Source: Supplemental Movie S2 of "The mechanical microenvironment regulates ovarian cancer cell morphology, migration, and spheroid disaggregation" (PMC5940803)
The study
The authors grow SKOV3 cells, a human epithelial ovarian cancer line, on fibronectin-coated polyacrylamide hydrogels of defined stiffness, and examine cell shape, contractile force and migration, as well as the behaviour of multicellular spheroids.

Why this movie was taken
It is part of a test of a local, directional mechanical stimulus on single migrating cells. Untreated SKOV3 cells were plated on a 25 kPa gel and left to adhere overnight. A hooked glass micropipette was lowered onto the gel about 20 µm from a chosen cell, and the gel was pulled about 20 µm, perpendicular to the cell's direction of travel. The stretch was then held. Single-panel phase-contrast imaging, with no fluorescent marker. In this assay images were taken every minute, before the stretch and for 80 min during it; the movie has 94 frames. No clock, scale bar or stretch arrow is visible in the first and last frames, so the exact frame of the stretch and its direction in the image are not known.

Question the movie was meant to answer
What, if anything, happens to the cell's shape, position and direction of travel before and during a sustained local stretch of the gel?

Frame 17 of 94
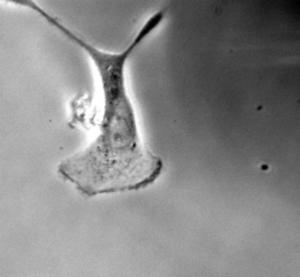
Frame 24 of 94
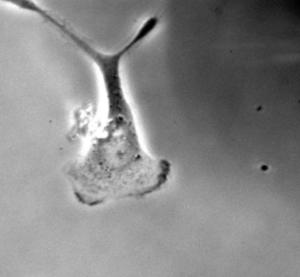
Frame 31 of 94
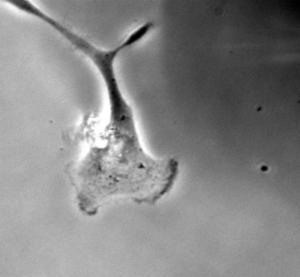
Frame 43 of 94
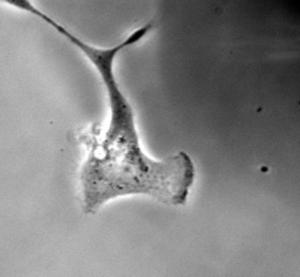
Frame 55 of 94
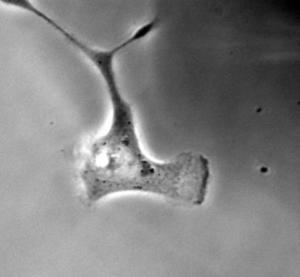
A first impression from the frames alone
The turn works by eliminating rival protrusions while the winner barely speeds up. Seen: the pull-facing edge already spread before the pull and afterwards advances only modestly faster at a near-constant pace. The large changes are the successive loss of the far corner (about 19-24) and of the forward lobe (about 34-43). Inference: a limited pool of actin regulators or membrane, with winner-take-all competition, would convert a weak bias into a near right-angle turn after about 30 min. That would explain the long delay better than direct stimulation of the nearest edge.

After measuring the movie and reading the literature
A pulled cell turns by dropping other fronts
In one filmed cancer cell whose gel was pulled to one side, the edge facing the pull kept creeping at about its old speed while the other parts of the front stopped one after another, so the cell ended up turned; the only other stretched cell available did not clearly do this, and the cause is untested.

Two limits come first. No unstretched cell movie exists, so the cause cannot be tested, and the one other stretched cell does not clearly repeat the pattern (0 of 1). What follows describes one cell.

The gel is pulled in one step between frames 11 and 12. Marks right of the cell move 20-25 px and one on its left about 8 px, so the gel is stretched across the cell, whose right corner is carried 18 px. At one frame per minute, the losses below follow 8 to 23 minutes later.

Before the pull the cell had a broad downward-facing fan whose right corner was already spreading, at 0.83 px/frame to the right (1.01 in the last six frames). After the pull it moved right at 0.96, then, from about frame 28, at 1.27. The rise is about a quarter, with a break near frame 30 but an uncertain date of 23-41. There is no prompt acceleration. The corner's downward motion faded from 1.97 to 0.74 before the pull and to about 0.3 after it, so part of its reorientation predates the stimulus.

The rest of the front fails in order. The left corner stalls at 18-20 and loses its dark rim by 25. The middle breaks at 23-25 into a smooth concave arc, an event the first reader did not list. The right part of the forward edge stops near 27. The forward-left lobe persists to 33 and then reverses. The observation is confirmed.

The mechanism is weaker. A graded shared pool predicts a loser that slows and a winner that gains. The forward-left lobe ran at 1.24-1.34 px/frame, as fast as the winner, until it failed. The winner's small gain is compatible with sharing, but is loosely timed and could be geometric. Phase contrast cannot separate pool limits, membrane tension, failing adhesion or contractile arcs. A spontaneous turn also remains possible; only the control angles in Fig 6D speak against it.

In Movie S3 one pull-side ray accelerates as a finger grows, 14-27 minutes after the pull, while its neighbours do not; the forward edge stalls then and retracts later. This leans toward the first reader's refuting outcome, in a different subline with rough tracking.

The paper shows this cell every ten minutes but reports only turn angle and a 'rapid and robust' response. Delayed polarity in durotaxis and protrusion competition are already described. This is a measured single example of a familiar behaviour, worth checking across the authors' stretched and control cells.

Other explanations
1. Limited pool or membrane-tension winner-take-all (first reader's mechanism). FOR: the winner's x speed rises about 23% near frame 30, around the loss of the front's right side (27) and forward-left lobe (33-34). AGAINST: the forward-left lobe did not slow while competing (1.24, then 1.34 px/frame); the break is loosely timed (23-41) and its best value precedes the last loss; the corner flattening to face right could raise x speed by geometry. A threshold collapse could still fit. About 15%.
2. Direct stimulation of the nearest edge. AGAINST in S2: x speed 1.01±0.17 just before and 0.96±0.12 just after the pull. FOR: the S2 late rise could be a slow stimulation; in S3 one pull-side ray of three speeds up about 14 min after the pull. About 10-15% for S2.
3. Spontaneous turn or fan splitting. FOR: the right corner's x speed was rising (0.62 to 1.01) and its y speed falling (1.97 to 0.74) before the pull. AGAINST: control turn angles cluster near 0 in Fig 6D, but n = 8 controls and 5 'responding' stretched cells. About 20%.
4. Passive distortion, or debris on the left flank. The stretch is one step then static; debris near the left corner in frames 22-31 could help that loss but not the mid-front or forward-lobe losses. About 5% as main cause.
These are about causes and overlap with the kinematic description above.

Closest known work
Nearest opened: PMC10739161 (passages): fibroblasts crossing a stiffness boundary, adhesion asymmetry within about 20 min and cell-scale polarity at about 2.5 h. Same: local change precedes whole-cell turning. Differs: fixed boundary, no sector-by-sector account. What is left as new is only the order and speeds of edge sectors after an acute pull, in one cell. PMC5940803 (source, opened): same cell, turn angle only. PMC4900667 (opened, passages): neutrophils, membrane tension through PLD2/mTORC2 limits actin assembly and in the model lets protrusions compete; no gel pulling. PMC3914813 (opened, passages): model of lamellipodia that form and retract under constant signalling, a stabilised one taking the lead; no mechanical cue. PMC10654570 (review, opened, passages): cites micropipette pulling and unstable protrusions on soft substrates. PMC8637444 (opened; no match for the pull or retraction terms). PMC3954768, PMC6863396: search abstracts only. From memory, untested: fibroblast turning by protrusion branching and pivoting, and the original pulled-gel durotaxis study; PMC3317800, tried for the former, was not in the collection.

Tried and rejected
Whole-cell texture/gradient masks include the phase halo and give noisy area gains. Fixed-line tracking failed after rims faded. Dark-rim length as a proxy for a shared pool was contaminated by granules. Splice, frame-repeat and stage-drift explanations excluded: one large inter-frame jump (the pull), drift about 0.06 px/frame in y. In the last 15-20 frames gel marks shift 1-3 px, outside the window used. My first version said total corner speed fell because of the pull and that S3 pull-side speed rose two- to threefold; both were too strong. The decline began before the pull, and only one of three neighbouring S3 rays shows the rise.

